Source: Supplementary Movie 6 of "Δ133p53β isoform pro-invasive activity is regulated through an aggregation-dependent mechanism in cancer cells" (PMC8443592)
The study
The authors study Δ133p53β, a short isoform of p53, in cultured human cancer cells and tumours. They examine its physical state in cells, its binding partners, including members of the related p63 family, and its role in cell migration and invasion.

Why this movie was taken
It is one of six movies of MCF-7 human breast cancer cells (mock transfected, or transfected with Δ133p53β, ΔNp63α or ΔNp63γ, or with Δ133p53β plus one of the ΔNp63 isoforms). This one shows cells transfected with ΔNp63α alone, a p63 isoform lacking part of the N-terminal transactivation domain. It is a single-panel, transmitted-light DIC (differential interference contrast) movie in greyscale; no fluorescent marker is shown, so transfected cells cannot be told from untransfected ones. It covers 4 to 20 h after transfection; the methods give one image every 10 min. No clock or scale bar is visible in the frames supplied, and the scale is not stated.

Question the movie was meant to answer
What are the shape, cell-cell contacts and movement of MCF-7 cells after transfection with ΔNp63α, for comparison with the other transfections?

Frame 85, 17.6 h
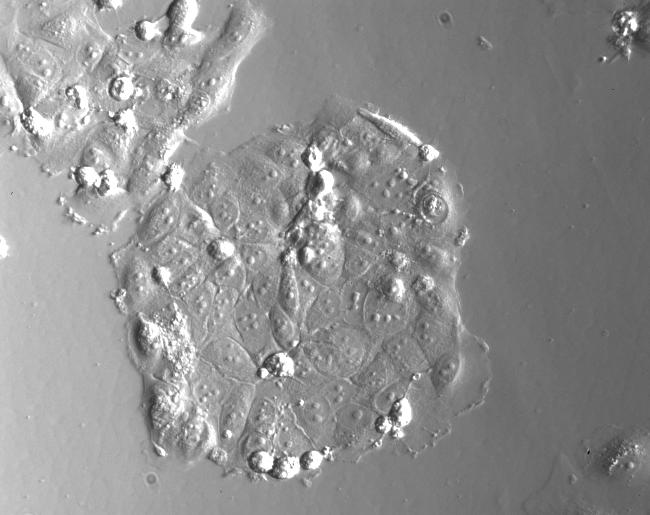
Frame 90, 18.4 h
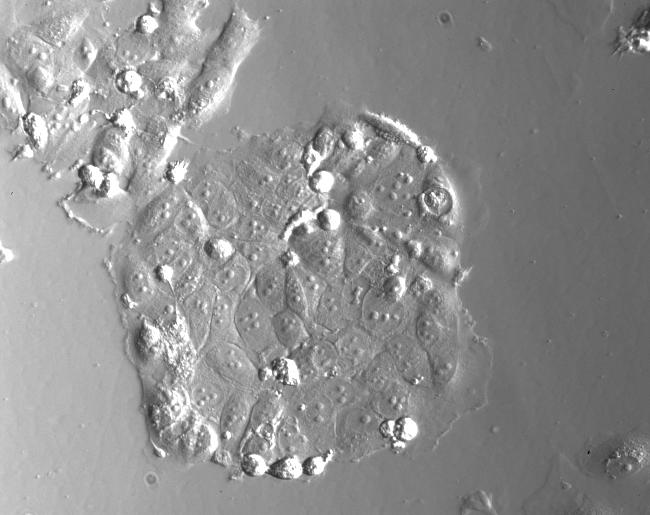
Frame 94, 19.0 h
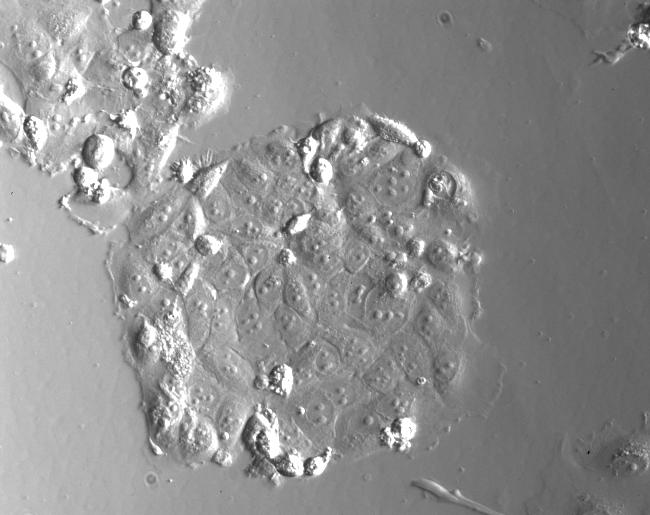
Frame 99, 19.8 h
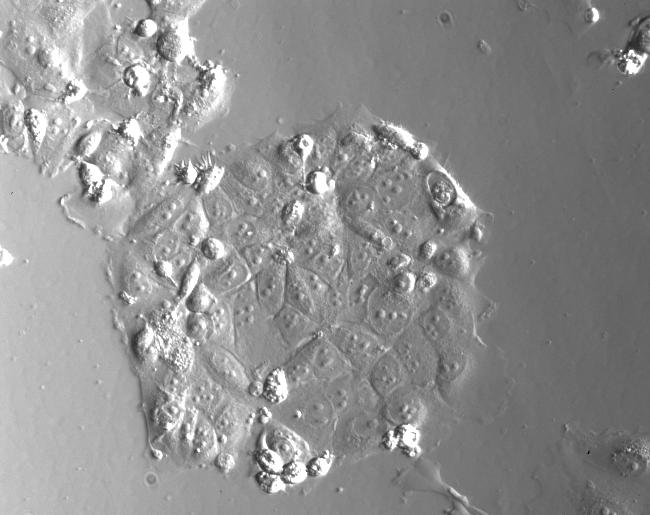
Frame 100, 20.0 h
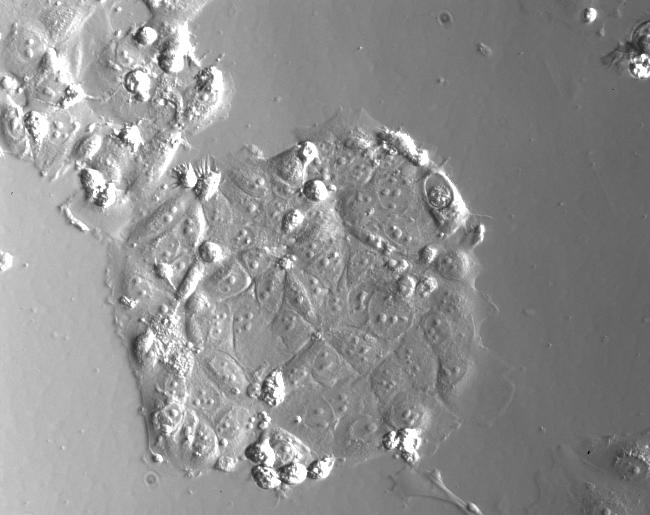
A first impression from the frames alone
A granular body sits in a clear enclosure inside an attached border cell. Frames: a round space with a granular body is clear at about 17.4-17.6 h and persists to 20.0 h, becoming oval as the border contracts. Knowledge: MCF-7 cells can form cell-in-cell structures, described mainly under matrix-detached conditions. Inference: engulfment of a neighbouring compact cell, a vacuole, or a cell beneath or above another are all possible. Its persistence in a tense, attached border is notable.

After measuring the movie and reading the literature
A shrunken cell apparently swallowed by its neighbour
In one event at the edge of an attached island of breast cancer cells, a shrunken granular cell stays pressed against a neighbour for hours and ends up in a clear bubble that looks to be inside it, something already filmed in ordinary cultures of this cell line.

Whether the host's membrane fully closes round the body cannot be tested in this movie: there are no optical sections, membrane label or death marker. What follows rests on one event in one cell.

The visible part is confirmed. At the upper-right edge of the central island, a clear space with a granular body appears at frame 84 (17.4 h) and is present in all 17 frames to the end. It is about 30 px wide, the body shifts within it, and it becomes oval as the border tightens at frames 98-100.

The body has a long history. Backward tracking reaches a separate compact cell at frame 41. Six of six forward tracks and fifteen of fifteen altered backward tracks agree, and the body's worst step (0.82) exceeds the 95th percentile of sixty random starts (0.72). That cell retracts beside a flat border cell with three nucleoli in frames 22-34, lies against its nucleus in frames 44-62, and is in the domed border region in frames 63-83. Only then does the clear space open. The body is therefore not the host's nucleus, and the late event is the opening of a space, not entry.

I think that the border cell took in or enfolded a shrunken, probably dying neighbour, at 0.6. A body held between cells and a swollen membrane of the dying cell itself are the main rivals. Uptake of a dying cell and entosis cannot be separated. Automatic rim fitting failed, so sizes are by eye.

Repeats are weak: 0 of 5 other movies show the same wide space. Movie 7 (ΔNp63γ) shows a narrow-rimmed body whose apparent enclosure ended as two separate-looking bodies, which lowered my confidence. Seven mock frames showed no clear case, but the screen was sparse. No link with ΔNp63α can be drawn.

The source paper does not mention engulfment in the text searched; Figure 5 shows no movie frames, and the searched supplements have nothing. The idea that this is notable in attached cells fails: Garanina et al. report 1.5-2% entosis in attached MCF7 monolayers, with thirteen cases followed by time-lapse (PMC5624876), and Durgan et al. filmed it in adherent MCF7 cells (PMC5505699). It is a real, well-traced but ordinary event.

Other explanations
1. Body trapped above, below or between cells in a fluid pocket, without full enclosure. For: a slit-like boundary beside it in frames 84-89; the movie 7 case came apart. Against: rim looks smooth and complete to frame 100. About 0.2.
2. The dying cell's own swollen membrane. For: dying cells in movie 5 make thin clear balloons. Against: the rim stays in the border dome, deforms with it and does not burst. About 0.15.
3. The host's own nucleus or an endogenous vacuole. For: host nucleoli are lost from view after about frame 65. Against: the body tracks to a cell seen alongside that nucleus. Under 0.05.
4. Focus or compression artefact. Against: persists and moves with the cell. Under 0.01.
5. Caused by ΔNp63α (a separate question of cause): untested; one event, no marker, no counts.

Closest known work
Nearest, opened in passages: PMC5624876 (Garanina 2017): entosis in attached A431 and MCF7 monolayers at 1.5-2%, inner cell in a large vacuole, crescent host nucleus, staged shrinkage; 13 MCF7 cases followed by time-lapse, 9 degraded and 4 exited. Same line, attached state and appearance. Differs: untransfected, hourly images, full enclosure shown by electron microscopy; here the inner cell is already shrunken before the space appears.
PMC5505699 (Durgan 2017, opened in passages): adherent MCF7 undergo basal entosis, largely dependent on mitosis, by time-lapse. Differs: a mitotic cell enters; no mitosis of this cell was recognised.
PMC6695441 (abstract opening only): non-professional phagocytosis by cancer cells described for decades.
PMC6076230 (abstract only): mutant p53 promotes engulfment; different p53 form.
One search for p63 with entosis returned no paper linking ΔNp63 to it.
Left as new: nothing of principle; only one traced example at 10-min intervals in which the clear space opens hours after the two cells come together.

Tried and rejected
Hough circles and ellipse rim fits: similar scores with and without a visible rim, so not used. Background drift by phase correlation: dominated by moving debris, not used. Movie 7 as a clear repeat: downgraded to partial. A nested-looking round cell at the lower border of the main movie, frame 40 near (265,440), and a small ringed body near (264,431) at frame 92: not followed, not counted. Movie 8 vacuole cluster and movie 5 bodies: no granular body in a complete clear rim, not counted. Entry at frames 79-85, as the first reader proposed to check: rejected, since the body tracks back to frame 41.

